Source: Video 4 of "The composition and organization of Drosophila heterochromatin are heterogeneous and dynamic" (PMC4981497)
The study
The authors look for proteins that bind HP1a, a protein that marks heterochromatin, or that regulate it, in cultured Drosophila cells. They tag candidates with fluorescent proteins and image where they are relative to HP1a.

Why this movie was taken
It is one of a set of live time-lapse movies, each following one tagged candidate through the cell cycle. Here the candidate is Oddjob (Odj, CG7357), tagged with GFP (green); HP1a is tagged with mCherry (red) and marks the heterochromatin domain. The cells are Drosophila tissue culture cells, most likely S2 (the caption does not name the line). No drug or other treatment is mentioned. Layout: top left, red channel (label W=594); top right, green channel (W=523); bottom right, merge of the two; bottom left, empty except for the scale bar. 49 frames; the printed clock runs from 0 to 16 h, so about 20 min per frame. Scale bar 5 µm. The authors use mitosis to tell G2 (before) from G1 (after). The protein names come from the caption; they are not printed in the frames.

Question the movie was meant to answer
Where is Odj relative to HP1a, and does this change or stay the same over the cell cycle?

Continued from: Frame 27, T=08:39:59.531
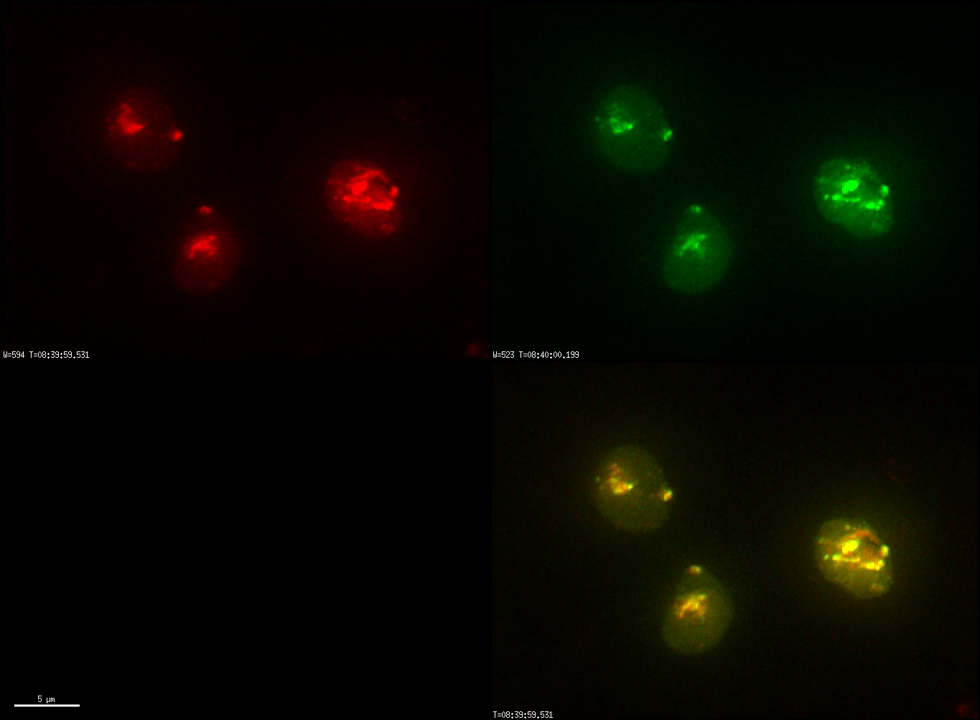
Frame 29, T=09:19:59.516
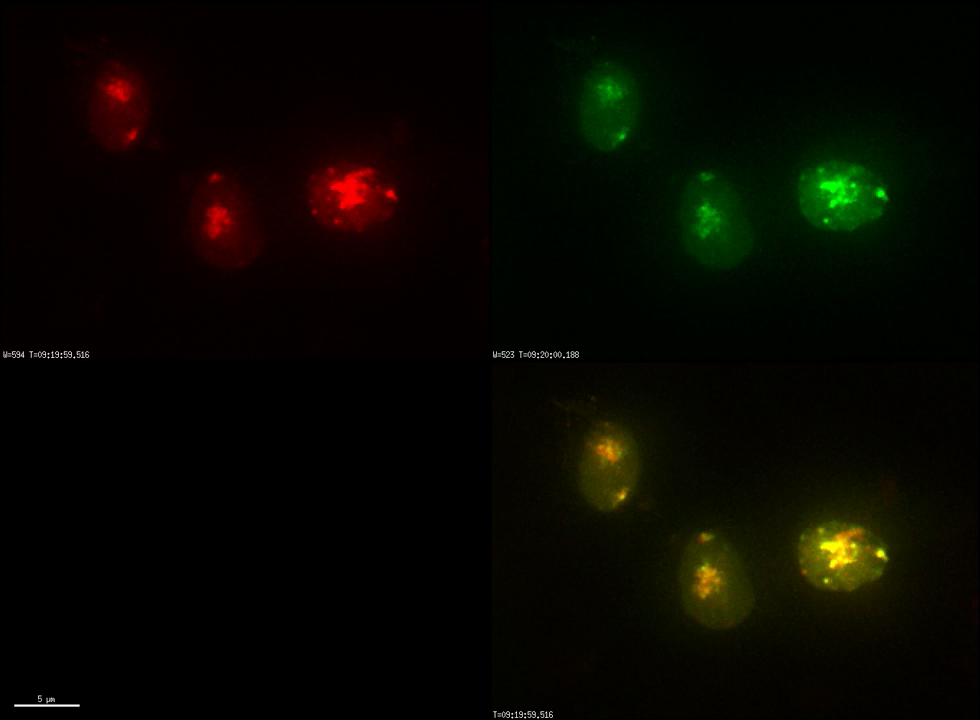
Odj weakens relative to HP1a in both daughters into the seventh hour after division, although it still overlaps the HP1a domain broadly. The Odj-to-HP1a ratio on their heterochromatin has dropped by about 10% since 8 h, continuing a slower decline since about 6 h, mainly because Odj dims while HP1a holds. The same ratio does not fall in the brighter cell, so uniform GFP bleaching cannot explain it, and focus should affect both proteins. The daughters may be making less tagged Odj, or losing it from heterochromatin and nucleoplasm alike, since the free pool declines relative to HP1a too.

The upper daughter's nucleus appears to turn largely as a unit. Its main cluster and outlying block swing about 50° around each other yet stay roughly 3 to 4 µm apart, and both keep HP1a and Odj. Near-rigid turning fits two blocks fixed within the nucleus better than free drift, so my earlier idea that they are separate blocks regains support. The lower daughter's block stays at its tapered tip.

The brighter interphase nucleus loses its hollow again, and its bars appear as one branched central mass, probably through rolling. Even so, an HP1a arm still carries little Odj, and small foci at the nuclear periphery differ in which protein dominates.

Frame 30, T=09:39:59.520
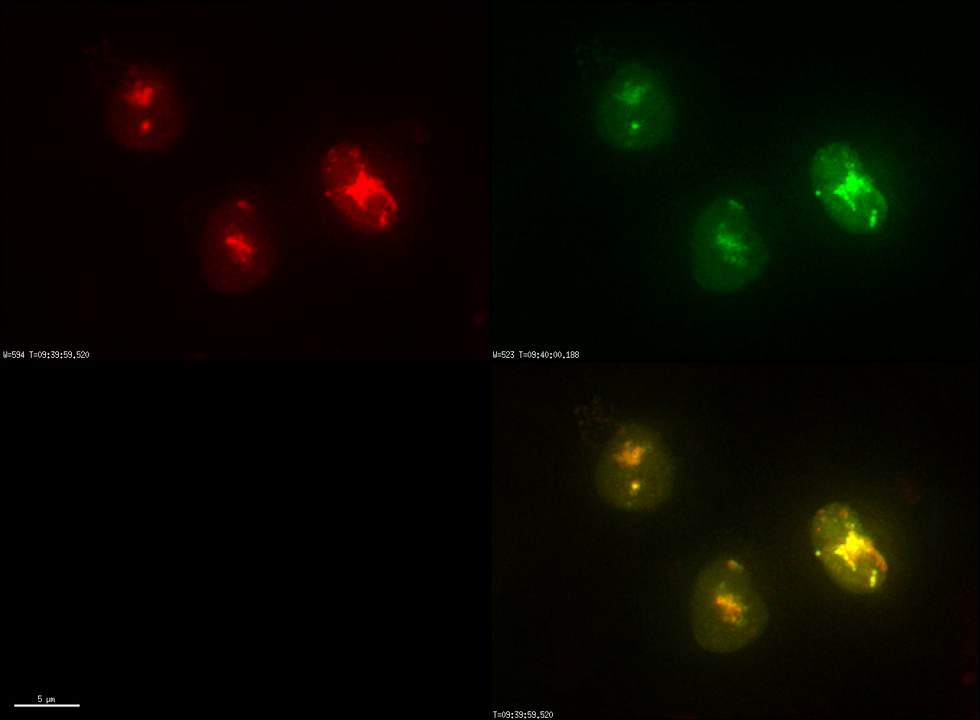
Odj stays in its heterochromatin subregions about seven hours after division, and the brighter interphase nucleus again shows how unevenly it loads. This nucleus has lengthened and narrowed at a waist, with a star-shaped mass of both proteins beside the notch. An HP1a arm curving along the envelope carries little Odj, several HP1a foci in one lobe are similarly poor, and one edge focus is mostly Odj. The main mass also lay beside the indentation at 4 h 20 min, so heterochromatin may be anchored there, though cytoskeletal pressure and rolling could produce the same view.

In the upper daughter, the outlying block now appears inside the outline, about 2.4 µm from the main cluster, as the nucleus looks wider. Rotation onto the upper or lower nuclear surface would allow it to stay tethered. It still carries strong Odj while the main cluster is HP1a-dominated, so uniform GFP bleaching alone cannot explain that contrast. The lower daughter's block stays at the nuclear edge.

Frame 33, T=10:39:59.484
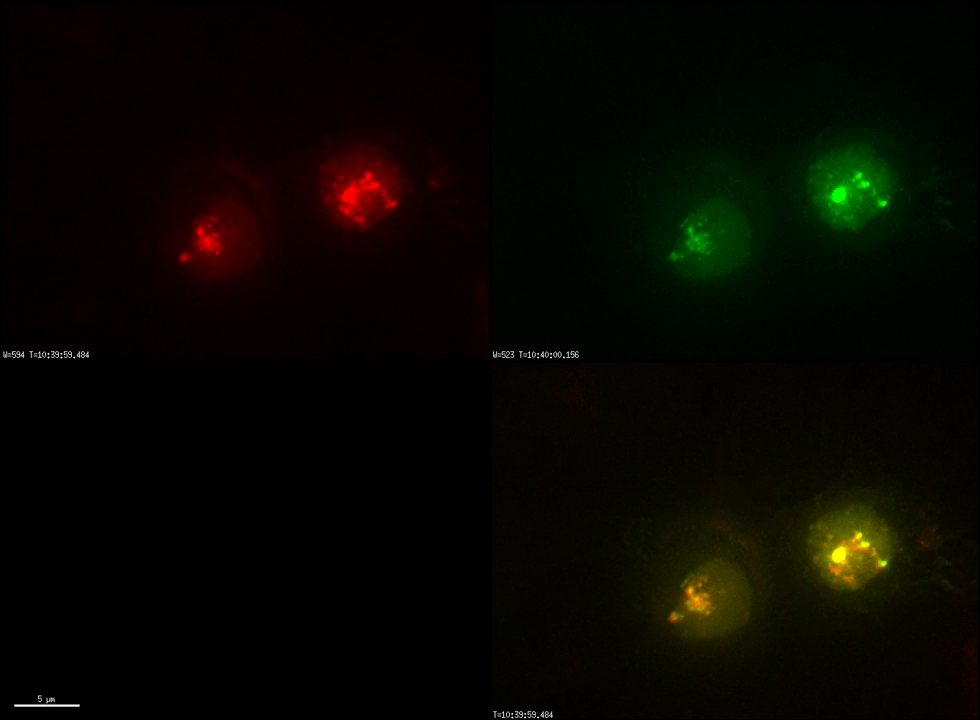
Odj stays broadly overlapped with HP1a in the lower daughter about eight hours after division, while the upper daughter drops out of focus. At 10 h the upper daughter still has a sharp nucleus with two separate heterochromatin groups. Twenty minutes later only a small, faint haze carrying both proteins remains, with streaks that suggest cell extensions, and at 10 h 40 min a faint, broad arc lies beside and partly around the sister's nucleus. The cell has probably lifted off and moved next to or over its sister, outside the focal plane. Death is possible but less likely; without condensed chromosomes or daughters in sight, this is no evidence for mitosis.

In the brighter nucleus, the waist disappears and a hollow reappears, rimmed largely by HP1a, with a thick shared bar on one side. The bar then appears as a rounded focus about 1.2 µm across, probably the same block seen end-on. A softer nuclear edge could reflect defocus or early mitotic entry, but the nuclear pool is still concentrated. The lower daughter's outlying block now lies at a different edge, as rolling would produce, while its main cluster carries both proteins together with HP1a the stronger.

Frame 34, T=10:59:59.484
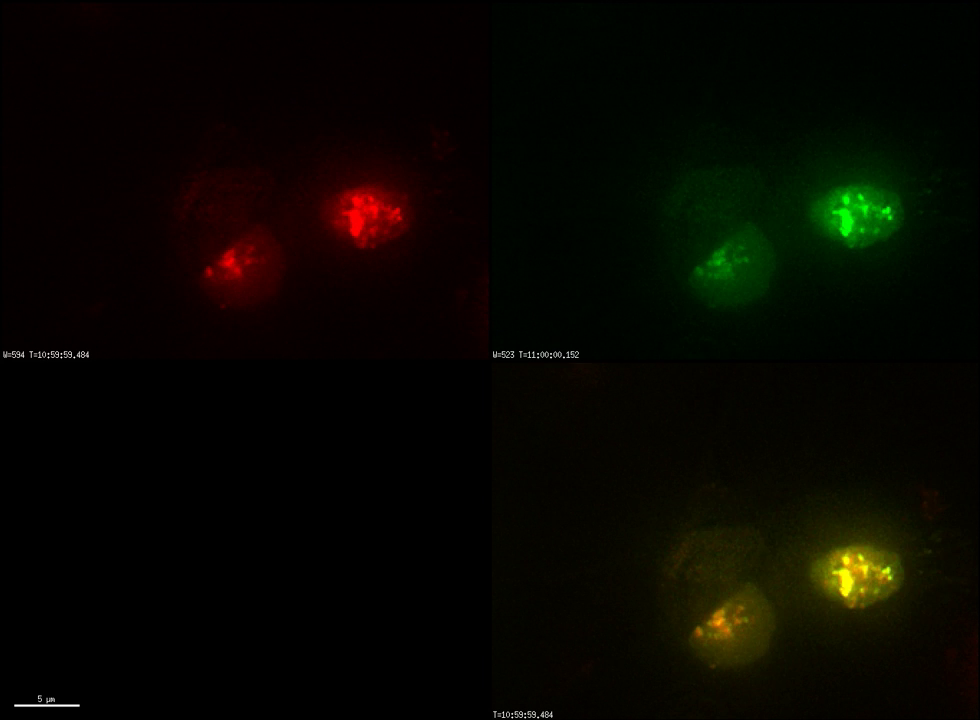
Odj still overlaps HP1a broadly in the lower daughter more than eight hours after division, but less of it is there. The Odj-to-HP1a ratio on its heterochromatin is about 0.7, against about 0.85 at 8 h, with no matching fall in the brighter cell. A slow decline in tagged Odj in this cell is therefore more likely than bleaching. Its outlying block remains about 2 µm from the main cluster at the nuclear edge, but the cluster has drawn out into an HP1a-dominated band with Odj weaker and patchier along it; rolling could expose this side.

The brighter cell is clearly still in interphase. Its nucleus is again sharply bounded, with diffuse Odj and HP1a held inside, so the softer edge 20 min ago was probably defocus rather than early mitosis. The nucleus has gone from round to an oval of about 7 by 5 µm, and its rounded shared focus is now a bar just over 2 µm long. That supports my reading of the same block seen end-on, although real stretching is possible. Odj still dominates a few foci at the opposite edge, while other HP1a spots carry little of it.

A faint, blurred patch about the size of a nucleus now abuts the lower daughter. It is probably the sister, out of focus.

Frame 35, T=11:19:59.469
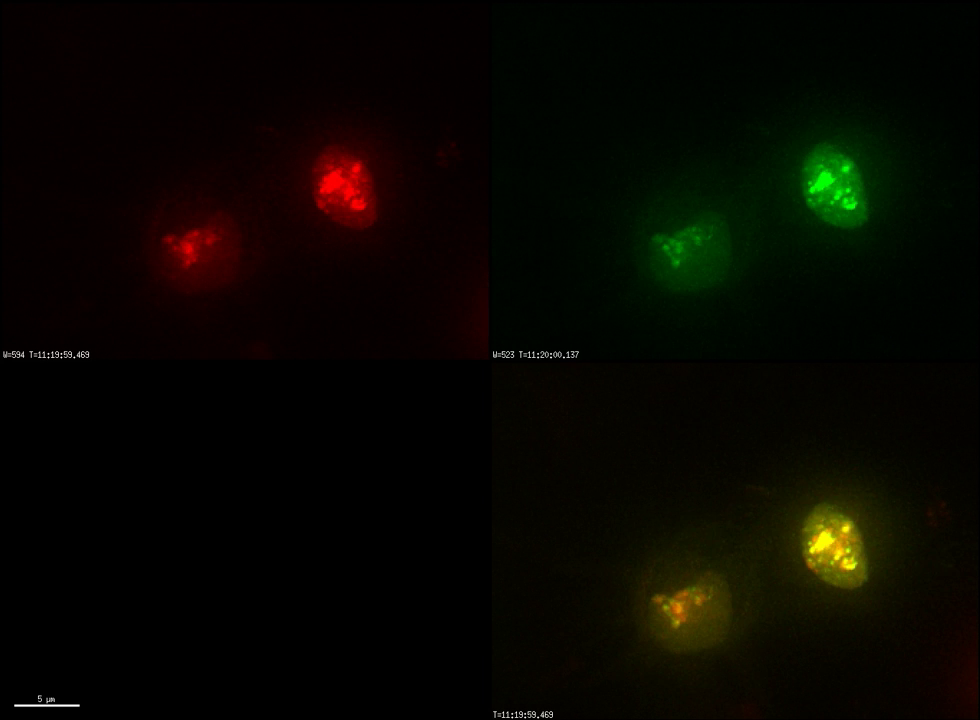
Odj becomes focal again in the lower daughter nearly nine hours after division. Its heterochromatin now appears as a forked cluster reaching the nuclear edge, with the outlying block no longer clearly separate, and Odj forms distinct foci at the tips and borders of an HP1a-rich core. The correlation between the two signals there, near 0.8 for the past three hours or so, drops to about 0.6, close to early G1, while the brighter cell's does not change. Viewing angle or focus could produce this in one frame, but it could also mark a real shift back to selective binding, since the Odj-to-HP1a ratio has not recovered.

The brighter interphase nucleus turns largely as a unit. Its long axis swings by roughly 60° with its size almost unchanged, and the large shared bar tilts the same way. The bar and the foci at the opposite side keep their order but look closer, about 2.7 instead of 3.5 µm apart, so the nucleus has probably tipped in depth too. The opposite foci, mostly Odj before, now include a cluster rich in both proteins, as overlap in this view could produce. Diffuse signal stays sharply confined, so there is no sign of mitosis.

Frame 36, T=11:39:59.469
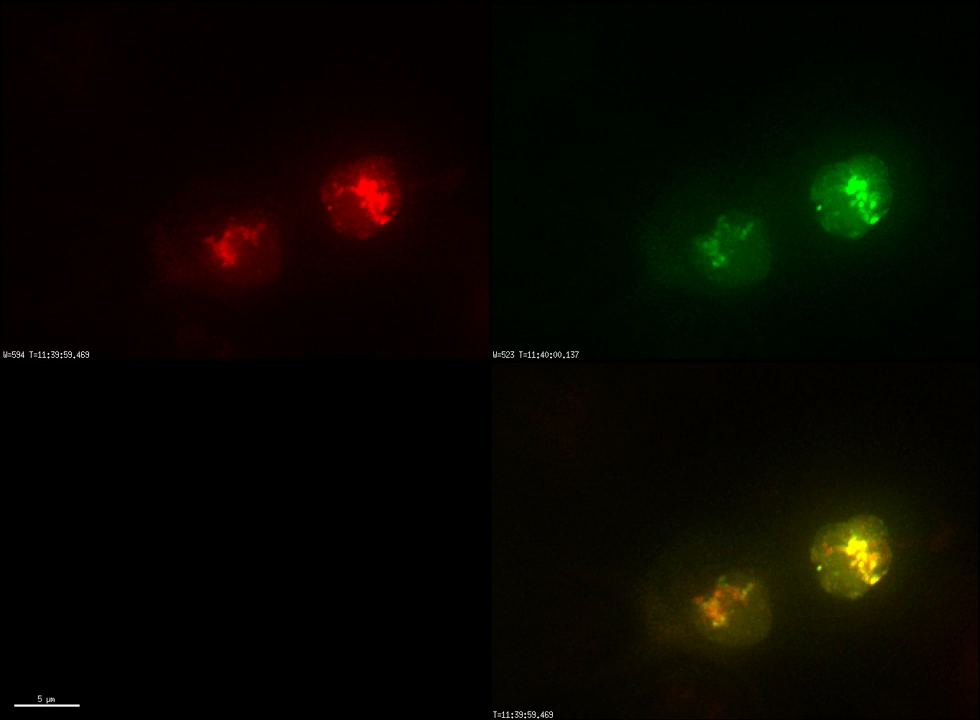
Odj keeps the more focal pattern in the lower daughter about nine hours after division, which makes a chance viewing angle 20 min ago a weaker explanation. The nucleus shifts about 3 µm toward its neighbour, probably through movement of the cell or of the nucleus within it, and the forked cluster travels along almost intact, with an HP1a-rich core and Odj toward the tips and borders. The HP1a-rich area looks larger than in the preceding hours, about 4.5 rather than 3 to 3.5 µm², so the domain may be starting to loosen. A faint haze beside this nucleus is probably the sister, still out of focus.

The brighter interphase nucleus shows another arrangement of the same material. Its outline goes from an oval to a lobed circle about 6 µm across, and its scattered foci now form one branched mass running from near the centre to the edge. Rolling or flattening explains this more simply than fusion of the blocks, since similar masses have come and gone. The mass carries both proteins, but a thin arm reaching across the nucleus is mostly HP1a, and a lone focus at the opposite edge is mostly Odj. The weakly labelled area they border could be the nucleolus. Diffuse signal is still confined to the nucleus, so mitosis has not begun.

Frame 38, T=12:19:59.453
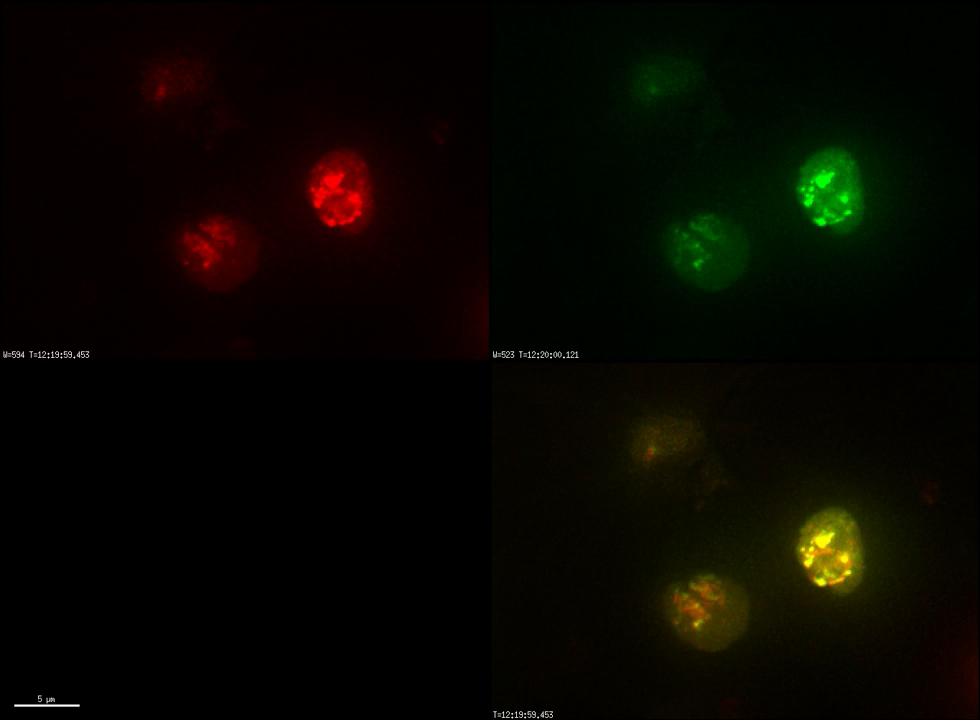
Heterochromatin opens out in the lower daughter nearly ten hours after division, and Odj marks only parts of it. The forked cluster spreads into two HP1a-rich bands across a narrow cleft, and the HP1a-rich area reaches about 5 µm², against about 3 µm² through most of G1. Odj lies mainly in patches along the borders. A nuclear fold or rotation could produce the cleft, but the larger domain resembles the mother cell's split heterochromatin in G2, so this daughter may be moving out of G1. Nothing here marks DNA replication, so that remains a guess.

The brighter interphase nucleus is deeply reshaped. At 12 h it is kidney-shaped, with its Odj–HP1a mass again beside the indentation, as at 4 h 20 min and near the waist at 9 h 40 min. The recurrence favours heterochromatin being held near that site, though rolling could still mislead. Twenty minutes later the nucleus is a smooth oval, so the dent is reversible or has turned away. Its heterochromatin now encircles a small hollow, possibly the nucleolus: Odj is strong in one large shared focus and several peripheral foci, while an HP1a strand between them carries little.

A dim, blurred nucleus carrying both proteins appears in the upper region. It is probably the lost daughter returning toward focus, making death less likely, but its identity is uncertain.

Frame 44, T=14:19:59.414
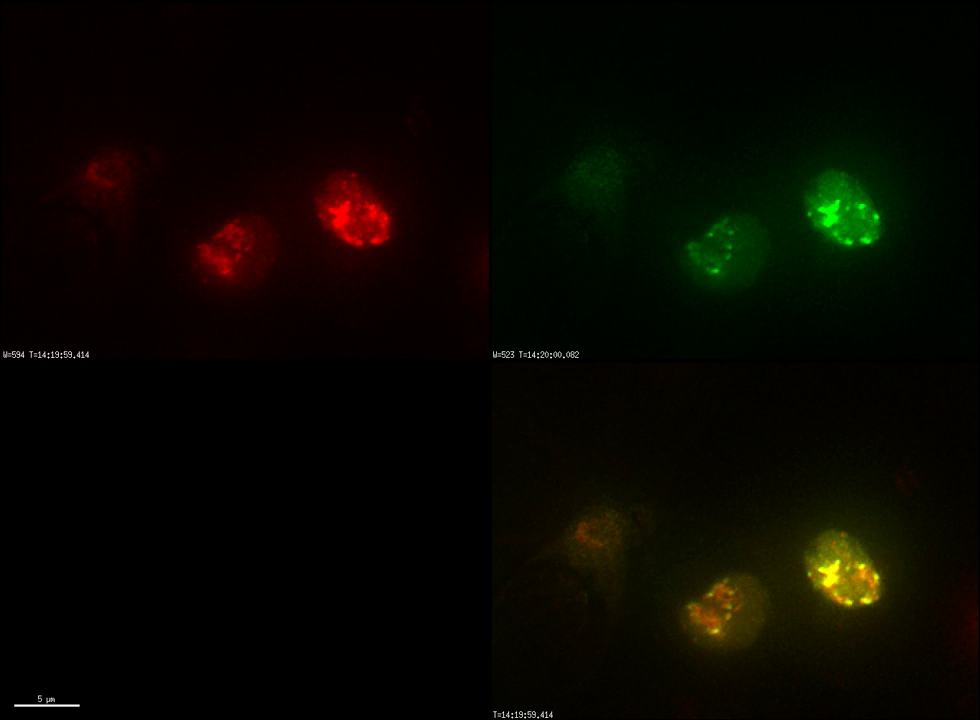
The lower daughter's heterochromatin stays open and Odj stays focal nearly twelve hours after division, so the change seen around 12 h is lasting. Since then the HP1a-rich area has held at roughly 5 to 6 µm², nearly double its G1 size, and only about half of it carries strong Odj. Sharp Odj foci now line an HP1a-rich, Odj-poor core. The mother looked much the same before she divided, in HP1a area and in overlap, so this daughter has probably entered S phase or G2, although nothing here marks either.

Odj has also declined relative to HP1a. The ratio on heterochromatin is now about 0.65, down from about 0.85 at 8 h, because Odj has dimmed by roughly a third while HP1a has changed little. The brighter cell shows no such fall, so bleaching is not enough; lower synthesis, turnover or weaker binding could each contribute.

The brighter nucleus briefly bulges into two lobes at 14 h, then is a smooth oval 20 min later, another reversible reshaping or rolling. Its nuclear pool stays confined, so it has not entered mitosis. The dim nucleus blurs away, then reappears beyond the lower daughter, probably a loosely attached cell above the focal plane. A strongly HP1a-labelled cell at the field edge again lacks detectable Odj, repeating the no-bleed-through control.

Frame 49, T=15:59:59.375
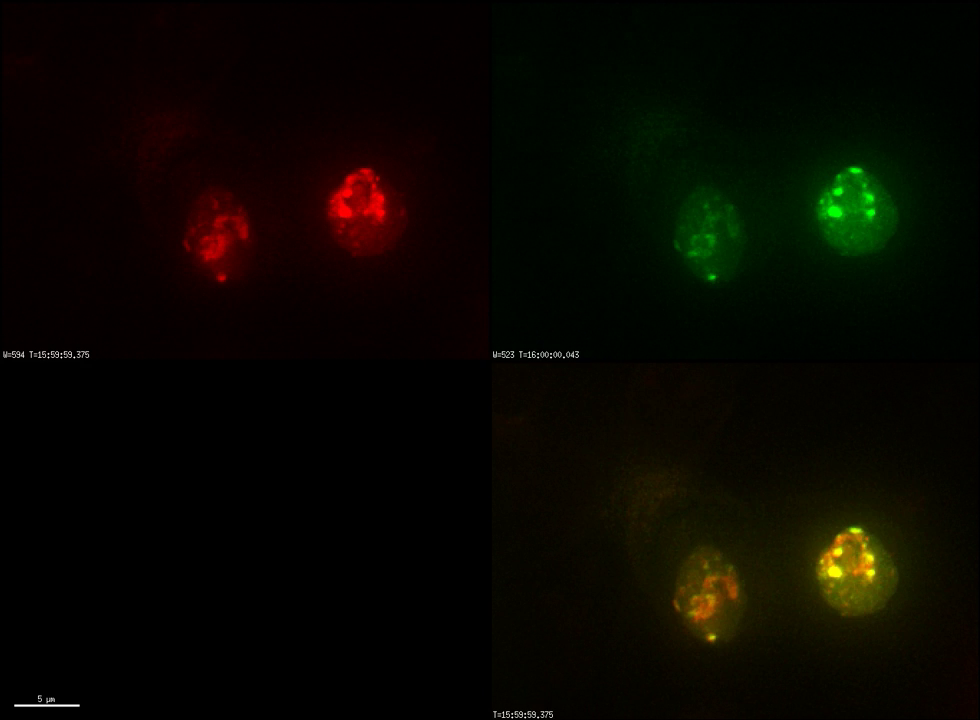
Odj is focal in both remaining cells at the end of the movie, more than 13 hours after the division. In the lower daughter, Odj rims an open, HP1a-rich core, and its ratio to HP1a there has fallen to about 0.6. A small block carrying both proteins, rich in Odj, reappears at one pole by 15 h 40 min, nearly 3 µm from the main cluster. It may be the same block as before, held at the envelope.

The brighter nucleus, still undivided after 16 h, rearranges its masses again, and in the last 20 min its heterochromatin comes to encircle a hollow, possibly the nucleolus. HP1a forms an almost continuous ring, while Odj is beaded along it in a few strong foci, as expected if Odj binds particular repeats within a broader HP1a domain. Rolling best explains the sudden new view.

Overall, Odj goes through stages relative to HP1a in this lineage: partial, focal overlap before mitosis; almost complete release in mitosis; sharp foci at HP1a borders in early G1; broad overlap from about 6 to 11 h; and focal binding again as heterochromatin opens, probably in S phase or G2. S phase is unmarked, only one division was seen, and the last stage rests on one daughter.

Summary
HP1a is known to bind methylated histone H3 and help gather pericentromeric repeats into heterochromatin. Odj, a zinc-finger protein, occupies this domain, probably through DNA sequence, HP1a contact or both. At 0 h, Odj forms foci within or beside HP1a patches in two interphase nuclei. At 2 h one cell enters mitosis with both proteins still on condensing chromatin, and by 2 h 20 min both fill its rounded body with only faint specks left. By 2 h 40 min HP1a is back on chromatin in both daughters while Odj is mostly diffuse. By 3 h 20 min Odj forms sharp foci at HP1a borders. Over the next three hours the daughters' nuclei grow and Odj spreads to overlap HP1a broadly, which lasts until about 11 h. One daughter leaves the focal plane after 10 h. In the other, heterochromatin then opens to nearly twice its area and Odj becomes focal again, while the Odj-to-HP1a ratio falls. The brighter cell never divides and shows no such cycle; at 16 h its Odj foci bead a nearly continuous HP1a ring.

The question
The movie answers in part: Odj stays associated with HP1a heterochromatin through interphase, but how closely they overlap changes. Overlap is partial in G2 (0 to 1 h 20 min; correlation about 0.6). Both proteins largely leave chromatin in mitosis (2 h 20 min), and HP1a returns first (2 h 40 min). Overlap is low in early G1 (3 h 20 min to 4 h; about 0.5), high later in G1 (about 6 to 11 h; about 0.8), and lower again from 11 h 20 min to 16 h (about 0.6), probably S phase or G2. The undivided neighbour stays near 0.8 throughout, so drift of the microscope is not the cause. Only one division was followed, at 20 min intervals, the late stage rests on one daughter, and S phase is unmarked. Overlap at this resolution does not prove binding.

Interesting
1. Odj switches from foci to broad overlap in G1 and back to foci later. In other work, mutating a putative HP1a-binding motif turns Odj's broad pattern into discrete foci (PMC7655104), so HP1a contact may be regulated through the cycle. I am fairly sure of the G1 change (both daughters) and less sure of the return; compact domains in projection could exaggerate the overlap. Imaging that motif mutant with a PCNA marker for S phase, in three dimensions, would test it.

2. HP1a returns to chromatin before Odj after mitosis (about 2.2-fold against 1.25-fold enrichment at 2 h 40 min, in both daughters). HP1a may help recruit Odj, or Odj may import more slowly or bind only after dephosphorylation. Confidence in the order is moderate, in the cause low. Imaging each minute with a chromatin marker, after HP1a depletion or with HP1a-binding mutants of Odj, would separate these.

3. Odj falls relative to HP1a on the lower daughter's heterochromatin, from about 0.85 at 8 h to 0.6 at 16 h, while the neighbour shows no such fall. Uniform bleaching cannot explain this; changing transgene output, Odj turnover or weaker binding could. Endogenous tags and FRAP would distinguish them.

4. Both daughters show a small outlying block carrying both proteins, often at the nuclear edge (8 h 40 min). It could be the same chromosomal region, tethered to the envelope. I am moderately sure it recurs and unsure of its identity; a lamin marker with a locus-specific label would test this.

